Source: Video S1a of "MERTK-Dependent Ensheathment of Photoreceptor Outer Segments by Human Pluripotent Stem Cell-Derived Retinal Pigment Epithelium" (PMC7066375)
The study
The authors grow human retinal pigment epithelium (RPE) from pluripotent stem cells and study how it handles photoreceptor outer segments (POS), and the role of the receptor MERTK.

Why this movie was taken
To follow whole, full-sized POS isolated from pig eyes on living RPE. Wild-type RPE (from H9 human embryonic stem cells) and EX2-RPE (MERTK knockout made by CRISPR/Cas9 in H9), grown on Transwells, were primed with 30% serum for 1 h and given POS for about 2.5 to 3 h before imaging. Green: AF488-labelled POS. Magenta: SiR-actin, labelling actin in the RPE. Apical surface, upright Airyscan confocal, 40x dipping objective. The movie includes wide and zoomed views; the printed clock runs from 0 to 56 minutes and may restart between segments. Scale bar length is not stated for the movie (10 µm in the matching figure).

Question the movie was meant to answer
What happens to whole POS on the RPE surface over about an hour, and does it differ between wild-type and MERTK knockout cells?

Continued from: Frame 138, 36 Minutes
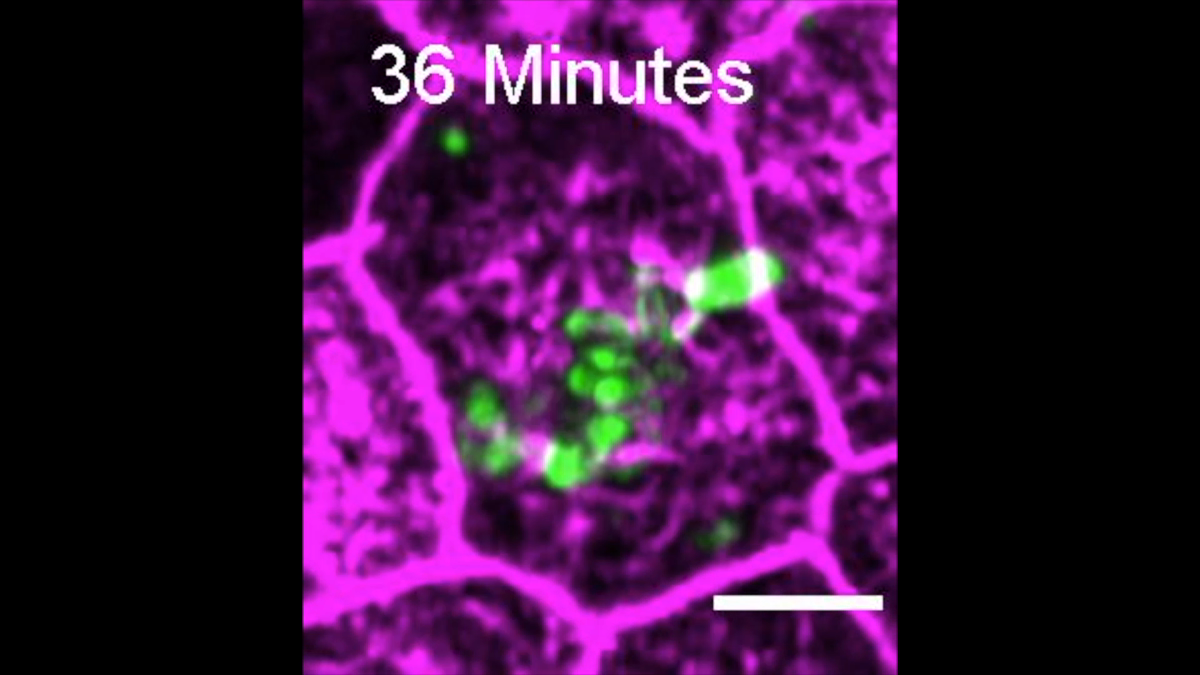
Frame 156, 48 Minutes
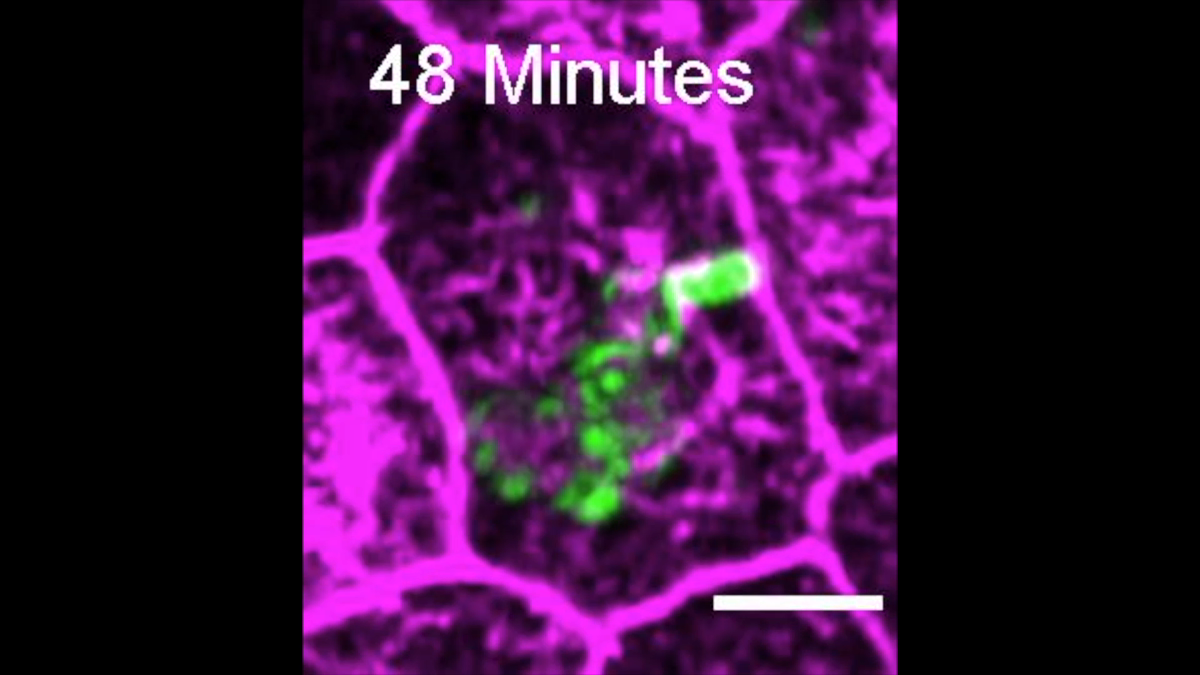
The RPE cell is now drawing the surviving rod off its border and back over its own apex. At 36 minutes the rod's outer end projected past the junctional belt, but by 48 it lies at the belt's inner edge. Actin overlaps the inner end heavily from 40 minutes, and by 48 it also edges the rod's upper side. A hooked strand of POS links that end toward the fragments. Inward pulling by an actin grip or partial phagocytic cup is therefore likely, with the strand perhaps acting as a tether. Actin at the outer tip may still be belt, so enclosure is unproven.

The central beads merge and separate again, one briefly becoming a short bar at 44, and by 48 many are smaller, dimmer granules beside a curved actin band. The shift from shredding to rounding inferred at 36 minutes was thus premature: the material is still being remodelled. Dimming, including near the opposite border, could reflect movement deeper into the cell or simply out of focus.

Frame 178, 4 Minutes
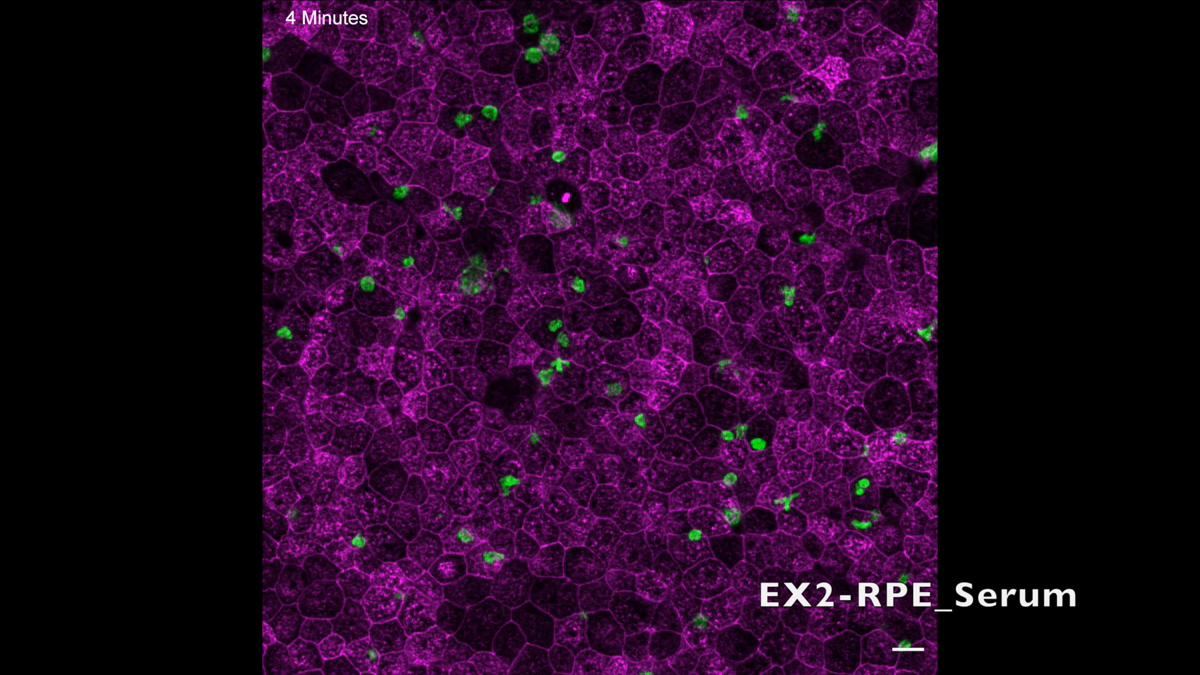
MERTK-knockout RPE still captures whole POS, as the new EX2-RPE_Serum label shows. MERTK is therefore not needed for attachment, which in other work depends mainly on integrin αvβ5. Most POS here are compact, rounded or lobed bodies: about 2 of 48 POS sites are split into four or more pieces, against 21 of 45 on the wild-type cells at their own start. This hints that fragmentation is the step that is impaired. However, a few diffuse granular patches are present, and these could be prior breakage, preparation debris or out-of-focus material.

Between 0 and 4 minutes most POS hold their place and outline. An extra POS joins a small group near the top and another appears at the right edge, probably loosely held or drifting into the plane. Four minutes is too short to show failed processing. The junctional belts are continuous, so loss of MERTK has not disrupted the epithelium.

The preceding wild-type cell ended at 52 minutes with its rod tilted and notched but uncut, actin on its inner end, and ingestion still unproven.

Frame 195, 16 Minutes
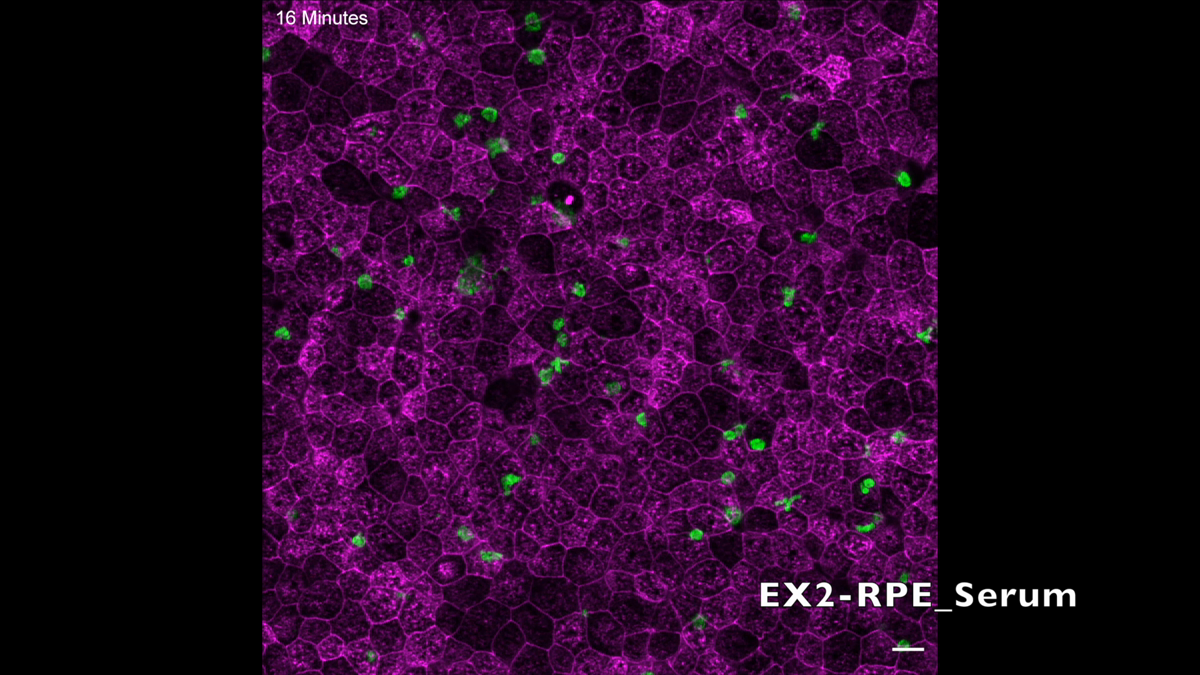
MERTK-knockout RPE holds most of its POS in place over these 12 minutes without visibly breaking them up. Compact, lobed bodies across the epithelium keep their outlines or only tilt slightly, whereas wild-type cells had already reworked at least one POS in a similar period. This fits tethering without the actin-driven fragmentation that MERTK probably triggers, though few wild-type POS changed that early and bites could be missed at this magnification.

The main activity is movement of weakly bound POS. The extra POS in the upper group leaves its neighbours after 8 minutes, and a similar diffuse body lies progressively farther along the epithelium at 12 and 16, so it is probably the same POS rolling across the microvilli. The POS that entered from the right edge stops by 8 minutes beside a dark gap in the actin signal, then looks more compact by 16. Tethering could have caught it, or it may have lodged there and turned. Both travel in roughly the same direction, suggesting medium flow rather than cellular pulling.

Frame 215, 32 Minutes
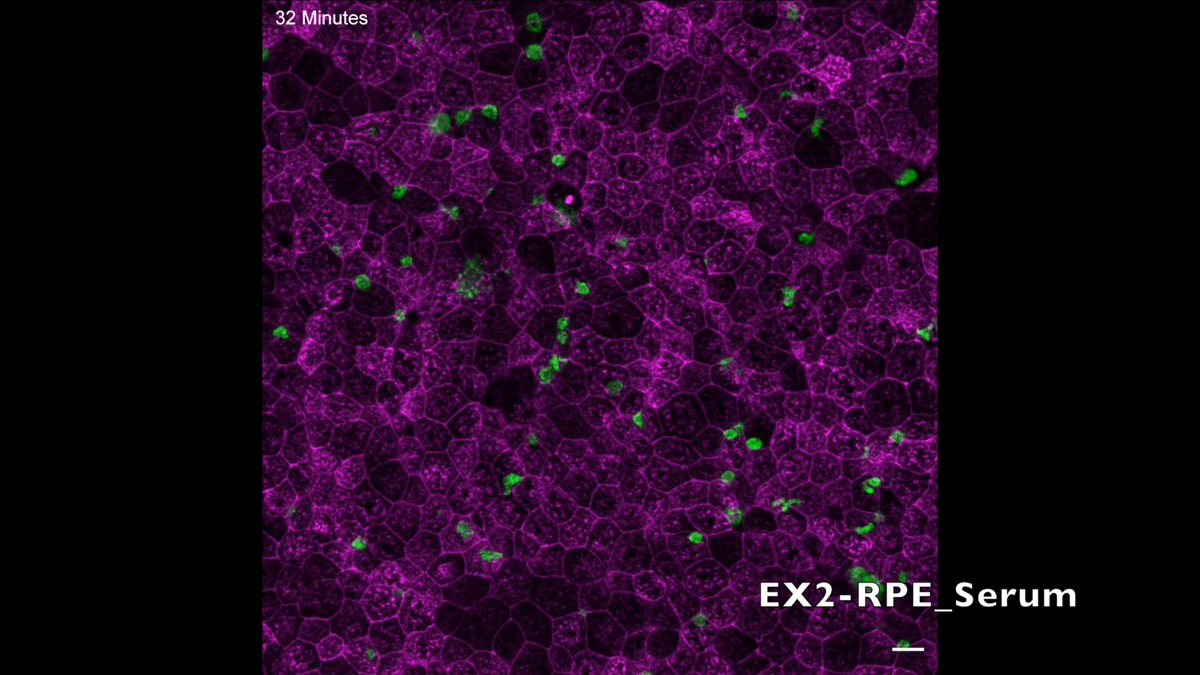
MERTK-knockout RPE still tethers most of its POS without visibly fragmenting them. The compact bodies across the epithelium keep their places over 16 minutes, with only small turns. Near the right edge, a lobed POS looks more drawn out and a nearby streak-like POS changes outline. Neither gives rise to a spreading set of granules, so pivoting on a tether seems likelier than biting, although small bites could be missed. The large diffuse granular patch also persists, as expected for material held but not processed.

The wandering diffuse POS is still mobile. It moves on until about 24 minutes, bends its course, and by 32 lies beside a stationary pair. That curved path weakens my earlier idea of simple one-way flow; uneven currents combined with brief, failed attachments fit better. Another diffuse cluster appears at the lower right by 32, probably a late arrival settling onto the apex.

Actin dims across the whole field near 24 minutes and then recovers, probably from a focus change, while the junctional belts stay continuous.

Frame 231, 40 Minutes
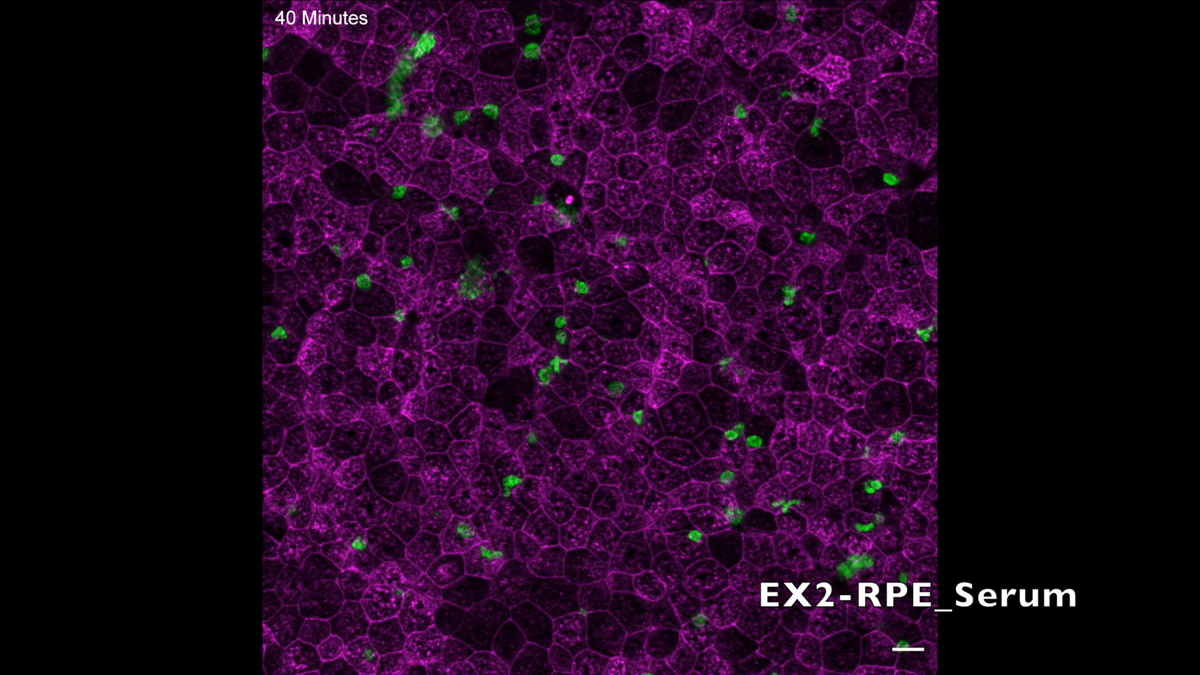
MERTK-knockout RPE goes on tethering most of its POS without visibly fragmenting them, so capture and breakage still look uncoupled after 40 minutes. Compact bodies across the epithelium keep their places and outlines, and the large granular patch persists.

Weakly bound POS make nearly all the changes. The POS beside the dark gap near the right edge broadens into two lobes by 36 minutes, then lies farther inward as a compact body by 40. It leaves no granules, so rolling fits better than biting, and my earlier idea that it had been caught or lodged holds only temporarily. The wandering POS shifts slightly but stays by its pair, perhaps a longer-lasting attachment. The late cluster at the lower right becomes better defined as it moves a little.

A long trail of POS signal appears above that pair only at 40 minutes. Neighbouring POS remain, so this is probably newly arrived material, either a loose chain or one POS smeared by moving during the scan, rather than cellular shredding.

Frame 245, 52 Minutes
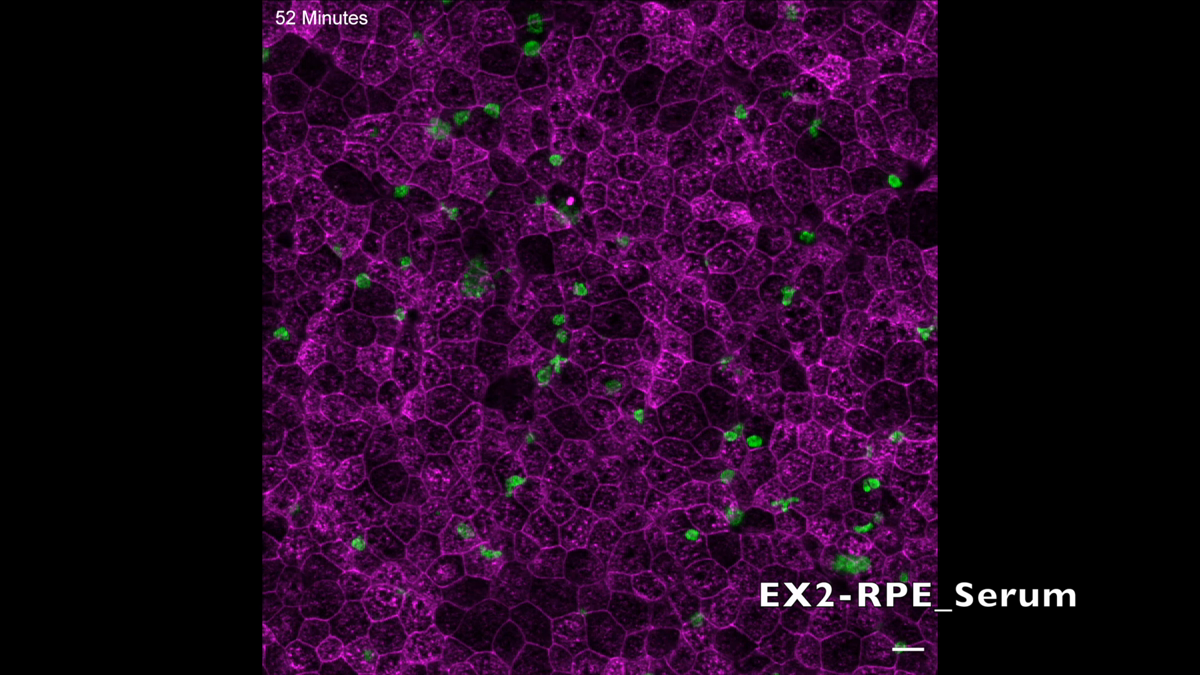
MERTK-knockout RPE holds its attached POS through 52 minutes, still without a clear case of one being broken up. Compact and lobed bodies keep their places, and the large granular patch persists. Over a similar period, wild-type cells reshaped several POS into granules, so the contrast fits intact tethering with impaired MERTK-driven fragmentation. Small bites could still be missed at this magnification, and uptake is not measured here.

The long trail of POS signal is gone by 44 minutes, leaving no granules on the cells beneath, which supports loose material passing over the apex rather than cellular shredding. A rounded POS lies beyond the trail's bright end at 44 minutes and is only partly in view at the field's edge at 48 and 52. It is probably the same POS, smeared as it moved during the scan at 40 and still rolling away. The wandering POS, by contrast, has stayed beside its pair for about 20 minutes and edges closer, so it has probably formed a lasting attachment, either to the apex or to its neighbours.

The POS near the right edge now turns nearly in place, rounding and then lengthening, while the lower-right cluster swings its long axis. Both suggest pivoting on a tether. The junctional belts remain continuous.

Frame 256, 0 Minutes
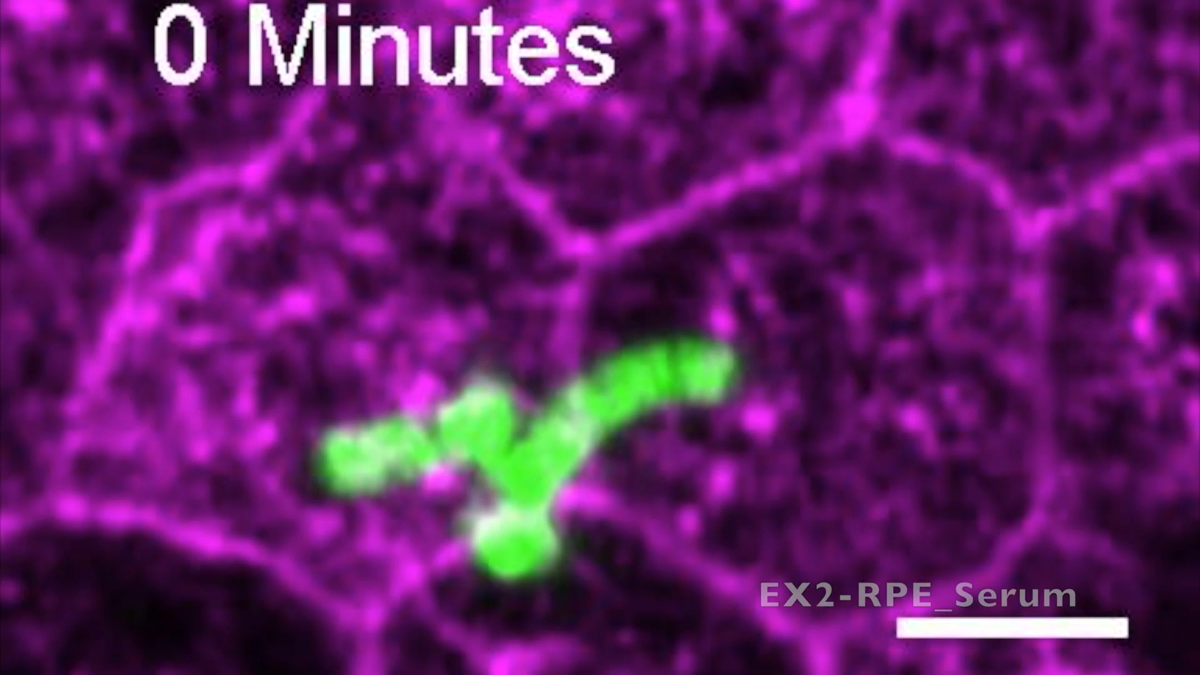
MERTK-knockout RPE holds whole POS material across a border between cells, in an assembly from the wide view now replayed enlarged from 0 minutes. A notched rod lies over one cell's apex, a curved arm reaches over its neighbour, and both meet a rounded end near where three junctional belts converge. This is probably two or more POS touching, though one bent or partly broken POS could look similar. The arms are smooth, without the scattered granules the wild-type cell later produced.

A dense actin focus lies against the rod's narrow part, well away from any belt, and is as bright as any spot on its host apex. The knockout apex can therefore still place actin beside a POS, perhaps in microvilli or integrin-based attachments, although in other work RPE lacking MERTK rarely builds full actin cups under bound POS (PMC8394172). Overlap at the rounded end may be largely belt. Actin at a POS is therefore not, by itself, evidence of MERTK-driven cutting; whether the notch deepens will be more telling.

The wide view ended at 56 minutes with most POS still in place and no clear fragmentation, supporting the earlier contrast.

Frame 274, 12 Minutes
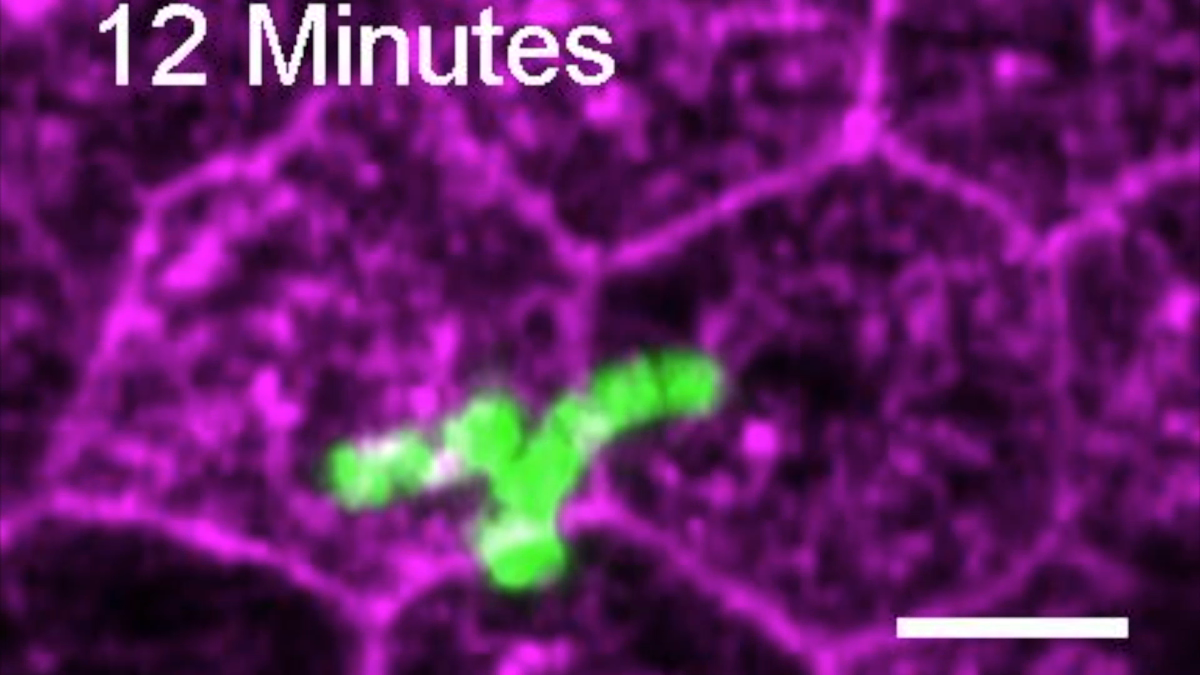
MERTK-knockout RPE holds this POS assembly without breaking it over 12 minutes, whereas the wild-type cell seen close up had opened a gap in its POS within 4. The arms and rounded end only shift relative to one another: the curved arm looks shorter and crowds against the rod at 4 minutes, then the cleft between them reopens by 8 and the arm partly re-extends by 12. This reversible motion fits flexing or tilting of tethered POS, and no granules are released. The fine transverse lines across the arm persist without widening, so they are probably cracks or bends in the disc stack, not progressing cuts.

Actin contacts change little. Overlap at the arm's tip fades by 4 minutes, but the dense focus at the rod's narrow part was there at 0 and is about as bright at 12. It lies at the rod's edge at first and beneath the POS by 8, so the POS has probably shifted over a standing contact. The notch itself is no deeper. The knockout apex can thus keep a grip at a narrow point without completing a cut so far. Actin along the arm's middle may be the belt beneath it.

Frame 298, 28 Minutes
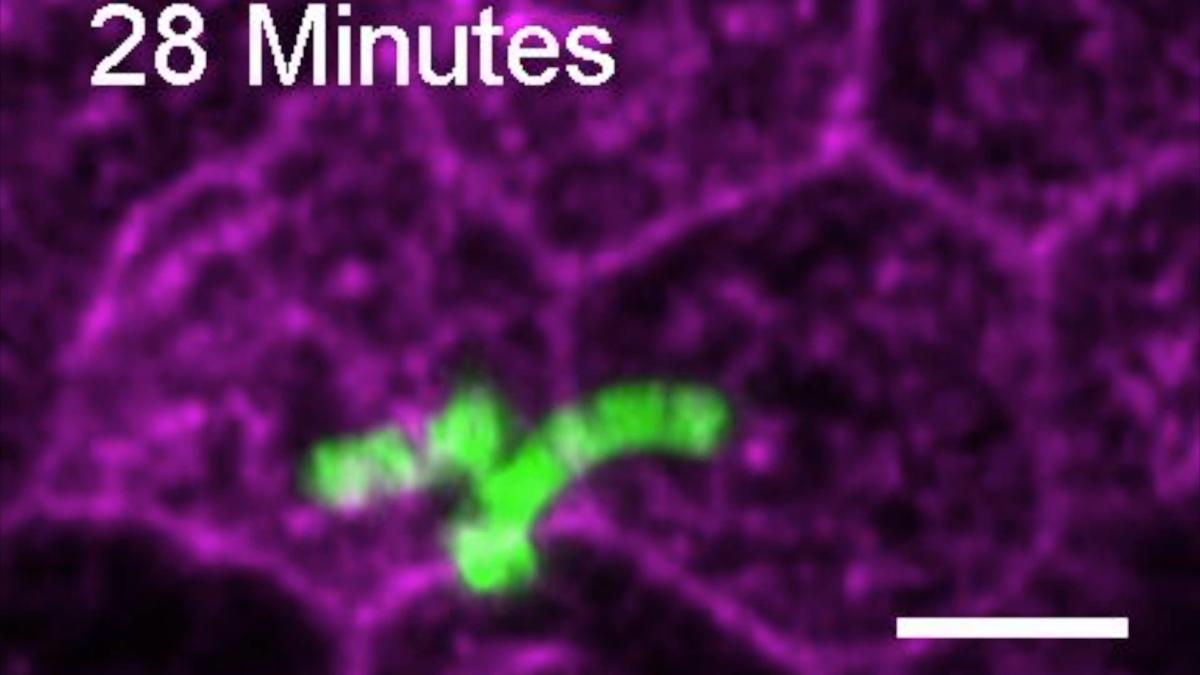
MERTK-knockout RPE keeps this POS assembly joined through 28 minutes, releasing no visible granules, whereas the wild-type cell seen close up was reducing its POS to granules and beads by this time. The one step toward a cut is at the rod's notch. POS signal there falls from about two-thirds of that in the flanking parts to about half by 20 minutes and stays there to 28. Actin lies at the notch's lower side at 16 and reaches into it from the opposite side by 28, though actin dims across the field from 24, so its strength is uncertain. A weak pinch could deepen the notch this way and then stall; a tilt of the rod could also expose it.

Elsewhere the POS mainly flex. The curved arm's free end bows and reaches slightly farther over the neighbouring cell by 28, while the rod and rounded end largely hold their places relative to the junctional belts. This suggests firm attachment at some points and a freer tip, moved either by weak apical pulling or by the medium. The rod's outer end also fades at 24 and recovers by 28, suggesting tilt or focus rather than ingestion. The arm's transverse lines are less evident by 28.

